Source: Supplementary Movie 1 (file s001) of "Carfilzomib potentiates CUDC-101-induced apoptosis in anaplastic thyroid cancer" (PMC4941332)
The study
The authors treat human anaplastic thyroid cancer cell lines with carfilzomib (a proteasome inhibitor), CUDC-101 (an inhibitor of histone deacetylases, EGFR and HER2), or both, and compare them with vehicle-treated cells.

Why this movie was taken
It is one of a set following 8505c cells in culture under vehicle, carfilzomib (6 nM), CUDC-101 (0.8 µM) or the two drugs together. The file has no caption and no treatment label; from the file order it is most likely the vehicle control, but this is not certain. Single panel, bright-field, no fluorescent marker. Cells were plated on glass-bottomed dishes, vehicle or drug was added 24 h later, and the dish was imaged in an incubator microscope (40x objective, 0.5x magnification changer) every 10 min for 48 h. Most images appear twice in the file (about 289 distinct of 577 frames). The printed clock runs only from 00:00:00 to 00:09:36 and does not match the stated real time. No scale bar.

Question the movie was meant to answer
How do the number, shape and survival of the cells in this condition change, if at all, over 48 h?

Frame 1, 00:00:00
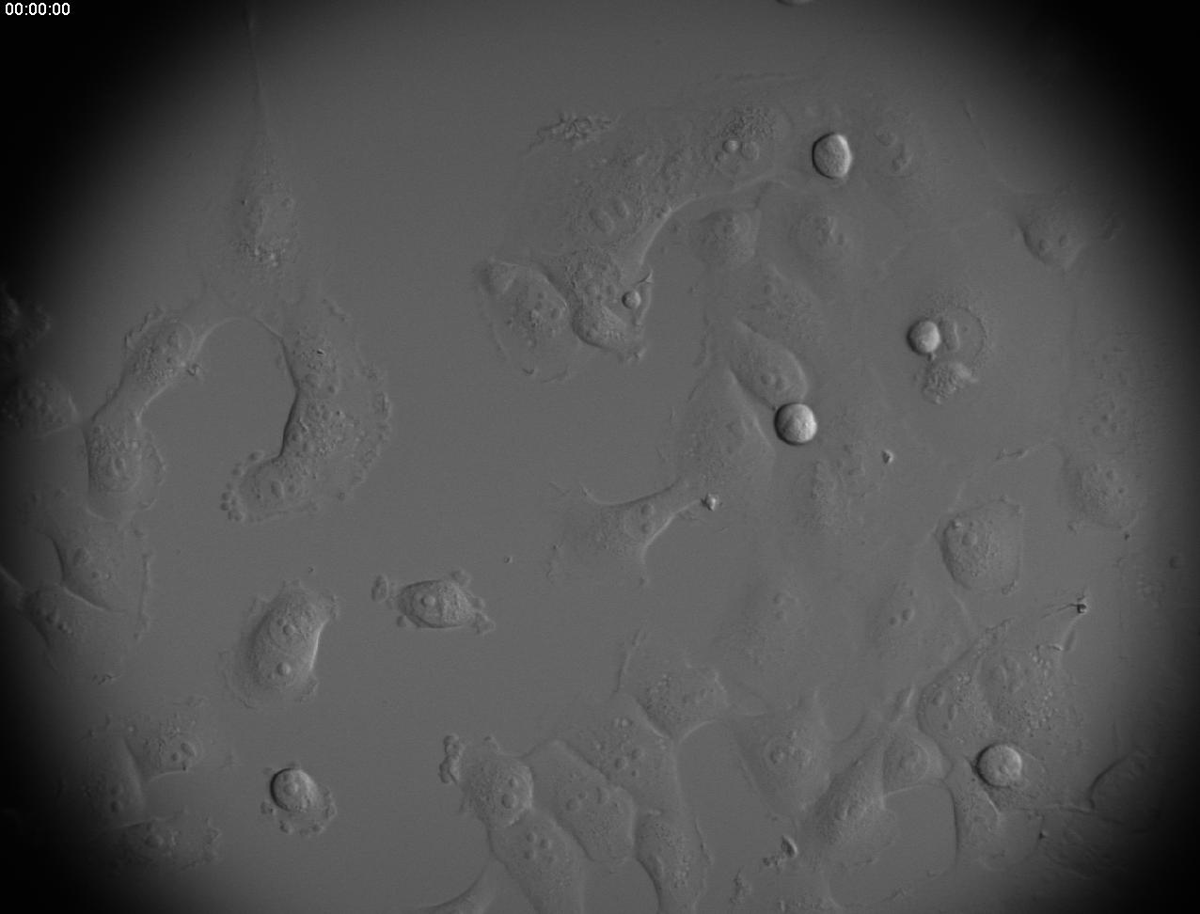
These 8505c cells come from an anaplastic thyroid carcinoma, a tumour that has lost most thyroid differentiation. The line is known to carry BRAF V600E and mutant p53, which favour unchecked growth. On glass, each cell spreads by pushing out actin-driven lamellipodia, grips through adhesions and contracts with myosin; to divide, it rounds up, splits and respreads. The drugs attack this cycle from different sides: carfilzomib blocks proteasomal destruction of proteins, including cell-cycle regulators, while CUDC-101 alters histone acetylation and cuts EGFR/HER2 growth signals. If this is the vehicle dish, as the file order suggests, it shows how far the cells multiply and survive undrugged.

About a day after plating, most cells are attached and thinly spread in loose groups, with open glass left for growth. Nuclei with prominent nucleoli suggest active ribosome production. Ruffled margins on several cells suggest protrusion, while smooth concave edges, as in the arched cells beside the gap, suggest contractile tension between adhesions; movement itself cannot be judged yet. A few cells are round and refractile. They could be in mitosis, poorly attached or dying, and only respreading as daughters, or blebbing and breaking up, will tell. There is no widespread death at this starting point.

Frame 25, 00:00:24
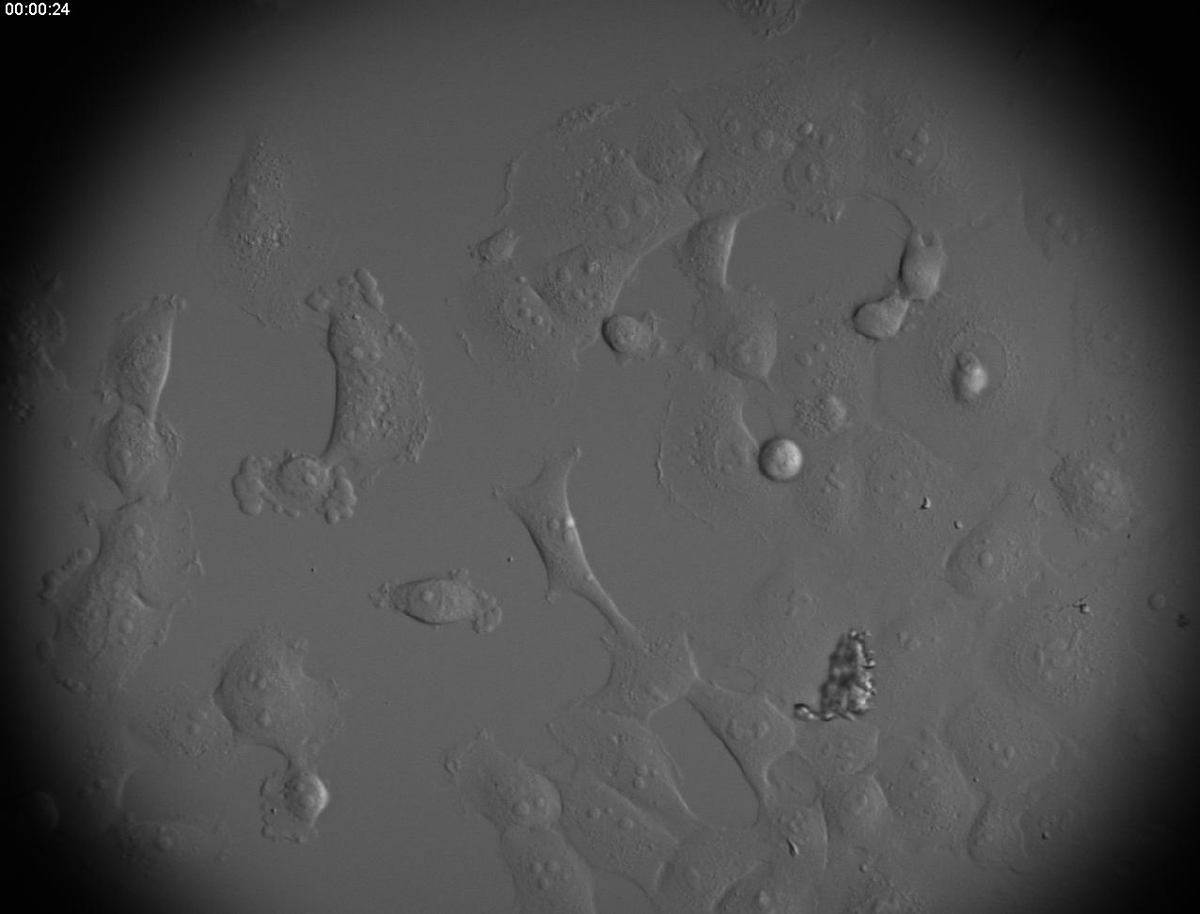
The cells are proliferating: three complete division in about two hours (from the 10-min imaging interval). Near the lower right group, a flat cell pulls in, leaving one thin tether, splits within roughly 20 min, and its daughters flatten over the next 20-40 min. A cell at the left margin follows, then one in the upper right group, where a line across the rounded cell, probably the aligned chromosomes, precedes the new pair. Rounding probably reflects adhesion release and cortical actomyosin tension making room for the spindle. Completed division requires cyclin B and securin destruction by proteasomes, so that step works here; this fits vehicle but cannot exclude slow drug effects.

The round cells seen at the start differ in fate. One at the top and one at lower right flatten within about 20-40 min without splitting, so they were re-adhering, perhaps as recent daughters. The central round cell stays round and unbroken throughout, far longer than the dividers, so arrest, poor attachment or early death is likelier than normal mitosis. Lobed margins persist on cells that remain attached, suggesting blebbing or ruffling rather than death. The spindle-shaped cell elongates to touch its neighbour, confirming active motility.

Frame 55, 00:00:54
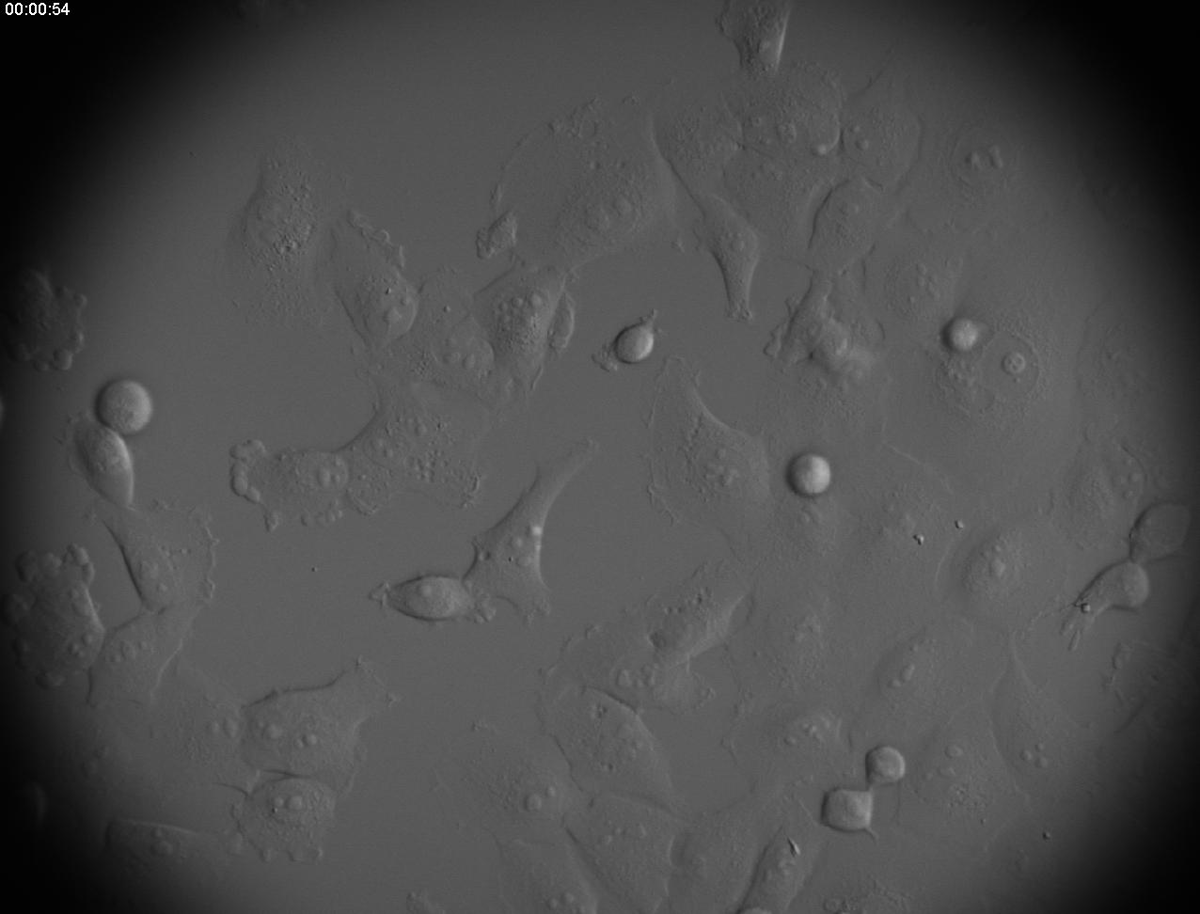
Division continues at a pace that argues against a general mitotic block: over about 2.5 h, three more cells divide. Above the persistent round cell, a flat cell withdraws its margins, rounds while one tether holds, lengthens into an oval and splits within about 25 min; its daughters are already pushing out ruffled edges. Separate pairs form at the right margin and in the lower right group. The earlier upper right daughters have flattened, so adhesion and actin-driven spreading recover quickly. Two left-margin cells have also rounded, probably for mitosis, but their outcome is not yet visible.

The central round cell stays unsplit for about 4.5 h, strengthening the case for arrest or poor attachment, though it remains intact. A smaller cell nearby has contracted and become more refractile, with irregular projections, possibly early death. The spindle-shaped cell releases its lower neighbour and contacts the small oval cell, suggesting contacts are transient as cells migrate.

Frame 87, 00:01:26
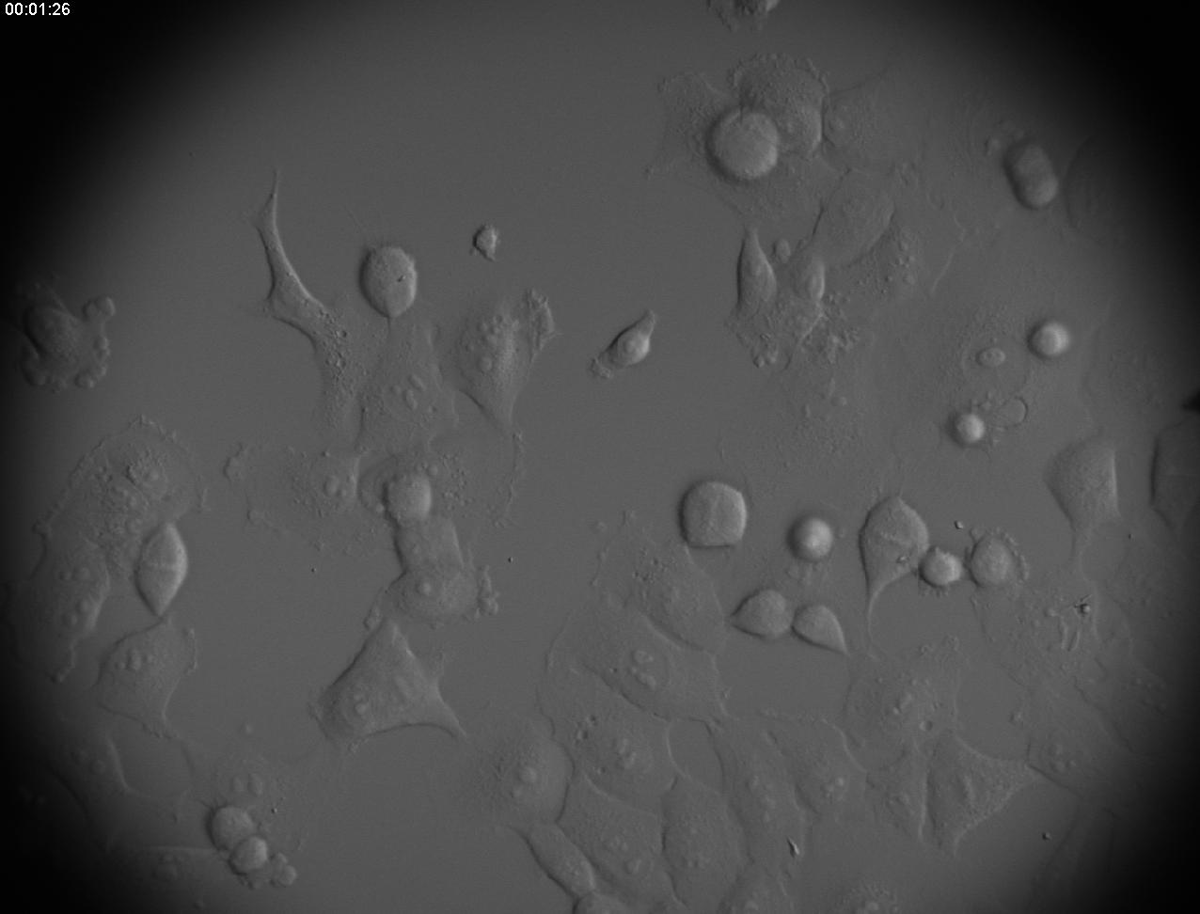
The population keeps cycling, and division is accelerating if anything: at least six cells split in about 2.7 h, and others are rounded. The motile spindle-shaped cell retracts, rounds against its oval neighbour and gives two daughters. Below the persistent round cell, an oval cell with a midline band, probably aligned chromosomes, becomes two daughters within about 40 min. Similar bands mark nearby cells now in mitosis, including the formerly arched cell. The left-margin daughters respread within about an hour, so adhesion recovery is generally intact.

Not every mitosis is normal. The broad flat cell at the top contracts into an unusually large sphere and stays unsplit for over 2 h, suggesting spindle-checkpoint delay, perhaps in a polyploid cell. One upper right pair remains compact, so slow respreading or failed cytokinesis is possible.

The older round cell, still unsplit after about 7 h, has shifted without spreading, favouring weak attachment over arrest. The small contracted cell with projections near it keeps stretching and pulling back, so it is alive but poorly spread. A different small cell, at upper left, shrinks into a tiny refractile ball, consistent with dying; death remains rare.

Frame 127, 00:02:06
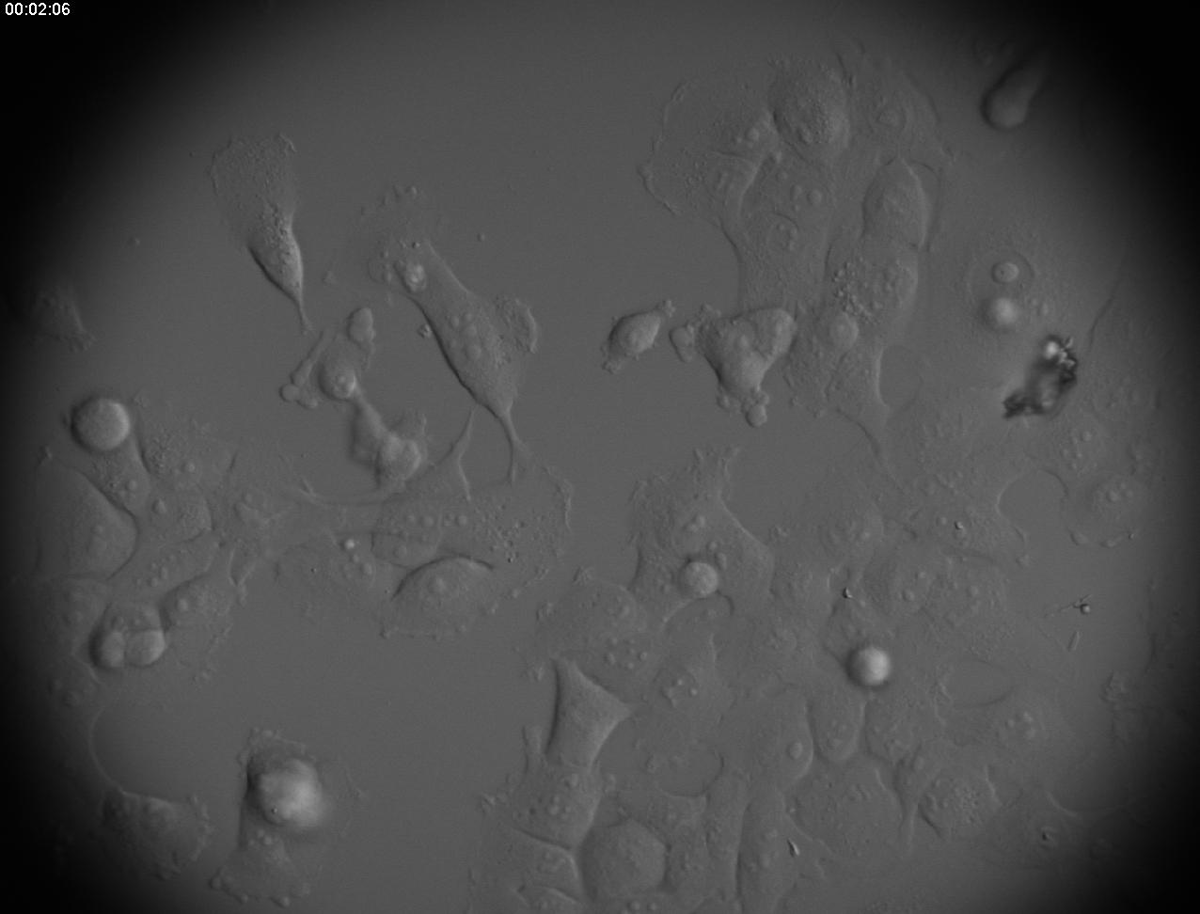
The culture keeps expanding: over about 3.3 h at least seven cells divide, and most daughters flatten into the patches. Both cells with midline bands, the squarish one near the centre and the one at the left margin, become pairs within about 35 min, supporting metaphase plates.

The giant sphere at the top, round for about 2.4 h, pinches into two lobes within about 10 min, so its mitosis was delayed, not abandoned. The lobes then close against each other and settle after about 1.5 h as a flat patch with many nucleoli; the furrow probably regressed, leaving a multinucleate cell, though two daughters pressed together are possible. The triangular lower-left cell contracts within about 15 min, with nucleoli visible minutes before, so sudden adhesion loss fits better than mitosis.

The tiny shrunken cell breaks into beads, so it died, probably by apoptosis. Within about 25 min the advancing edge of a neighbour reaches the beads and draws them onto or into itself. This resembles engulfment, which epithelial cells can perform (PMC5712531). The central round cell remains whole but unspread after about 10 h, again suggesting weak adhesion.

At upper left, an elongated cell frees its rear and fans out a broad lamellipodium into open glass, consistent with actin-driven migration.

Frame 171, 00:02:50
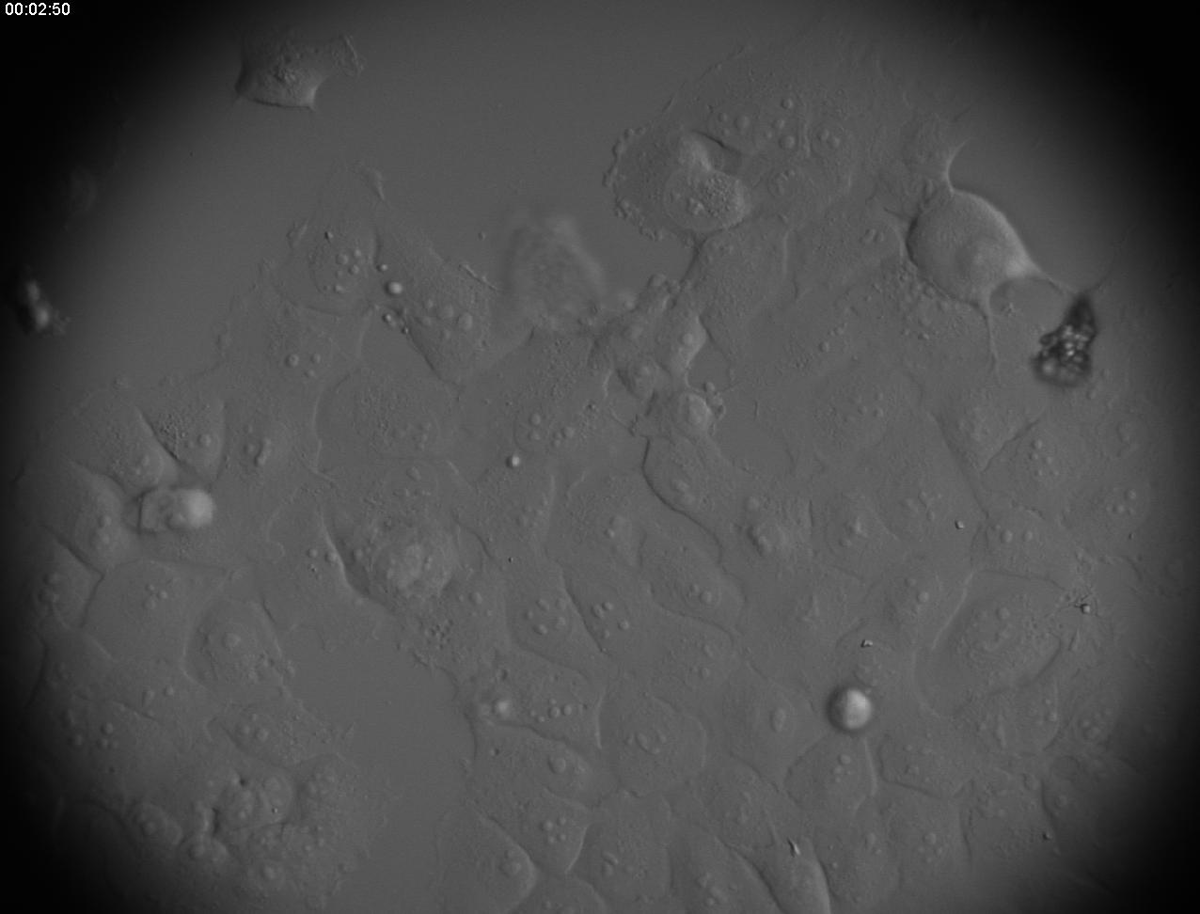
The population is moving from separate patches toward a nearly continuous sheet, as divisions supply cells and spreading and migration close gaps. In about 3.7 h, a lens-shaped cell left of centre rounds, splits and begins flattening; at least two more pairs form at lower right and soon flatten. The two patches now meet across the middle. The upper-left cell keeps its fan ahead, retracts its tail and moves farther into open glass, confirming directed migration.

The small poorly spread cell near the centre top reaches the adjoining group and flattens into it, so contact with neighbours probably helps it attach. The dead cell's beads stay on or in the cells that collected them for hours, consistent with slow breakdown after engulfment.

The lower-left cell stays raised for over 5 h, piled with neighbouring daughters, then flattens without a clear split, which fits recovery from detachment. At upper right, a very broad, thin cell contracts within about 40 min into a large body held by tethers, still carrying a small refractile body on its surface; this could be mitotic entry or stress-driven retraction.

The persistent round cell remains intact but unspread at about 14 h. Widespread death is still absent.

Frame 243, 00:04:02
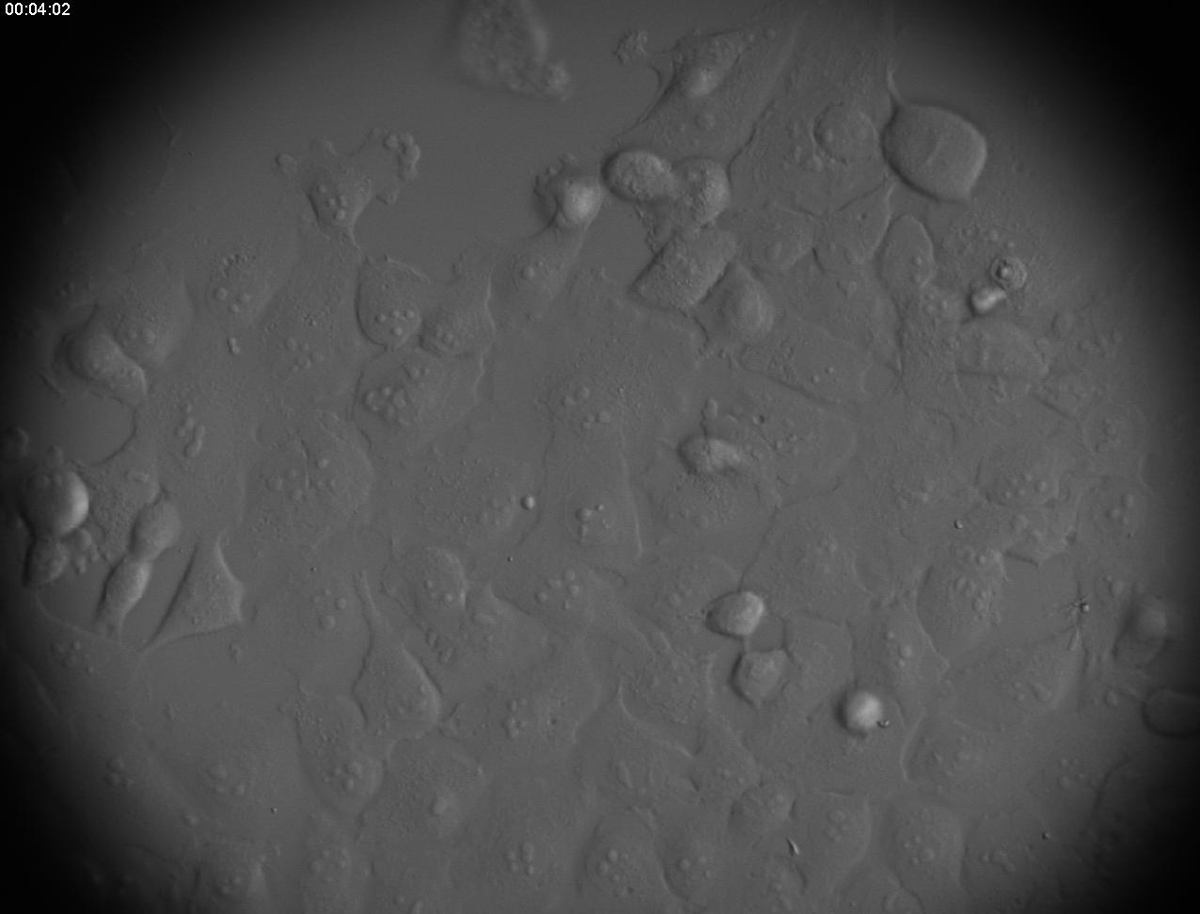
The culture is still cycling at roughly 20 h, but mitosis is uneven. A cell near the upper left edge of the sheet rounds, then separates within about 10 min into three bodies that flatten in about 40 min. This is a tripolar division, as happens when supernumerary centrosomes are not clustered into two poles (PMC6422193); whether all three stay separate is unclear. Another cell splits near the bottom, and a flat cell below the centre becomes two within the last hour. A central cell contracts to a teardrop, then abruptly shows one raised lobe and one flattening lobe, probably a division tilted out of the dish plane.

The huge upper right cell stays contracted for over 4 h, then starts to pinch in two; the furrow mostly closes again within about 20 min and the cell flattens. This favours delayed mitosis with failed or very unequal cytokinesis. Beads left on it are probably remnants of the small body it carried. Farther up, another very large cell rounds and now carries a midline band, probably a metaphase plate.

Several cells near the top and left margin are compact at once, by mitosis or retraction, and small gaps reopen on the left. The persistent round cell remains intact and unspread.

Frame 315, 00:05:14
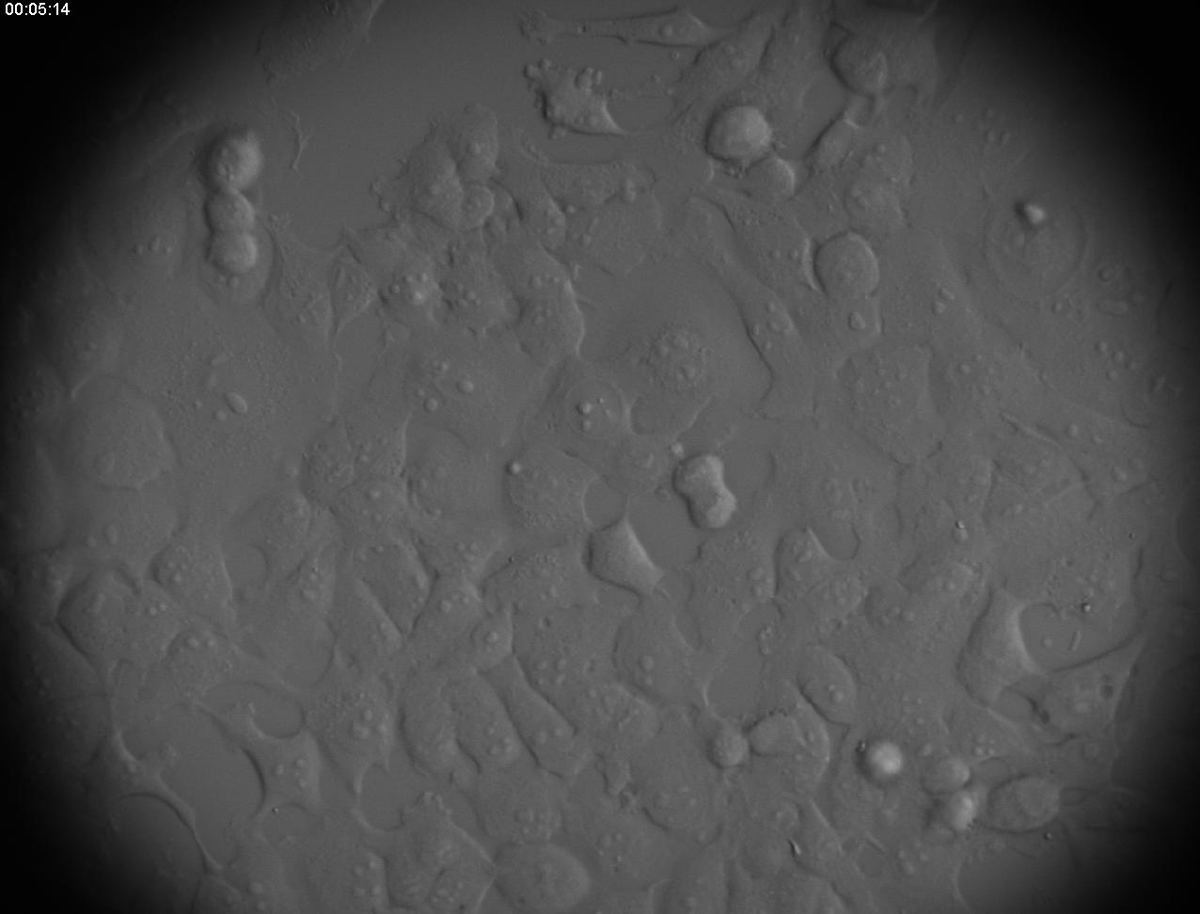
The cells continue to cycle through about 26 h, packing the sheet more densely with smaller cells. The very large upper right cell with the midline band splits within about 15 min, under an hour after rounding, and its two similar daughters flatten within about 2 h. The band was therefore a metaphase plate, and great size alone does not block cytokinesis. A round cell above the centre probably divides, leaving two flattening daughters an hour later. One cell right of centre now has a deep waist, the cleavage furrow that an actomyosin ring tightens after anaphase. At the upper left edge, two neighbouring rounded cells become a chain of three, probably because one divided. A heart-shaped pair among the compact left-margin cells, soon flattened, supports mitosis there.

The raised central lobe flattens within about 30 min, so it was respreading, not dying. Near the top, a different cell has drawn into a ball for over 4 h with nucleoli still visible inside, so it is in interphase and weakly attached rather than arrested in mitosis.

Gaps open and close within hours, and concave edges border new ones at lower left and right, so contraction and migration keep remodelling the sheet. The persistent round cell remains intact and unspread, and there is still no widespread death, consistent with vehicle but not proof of it.

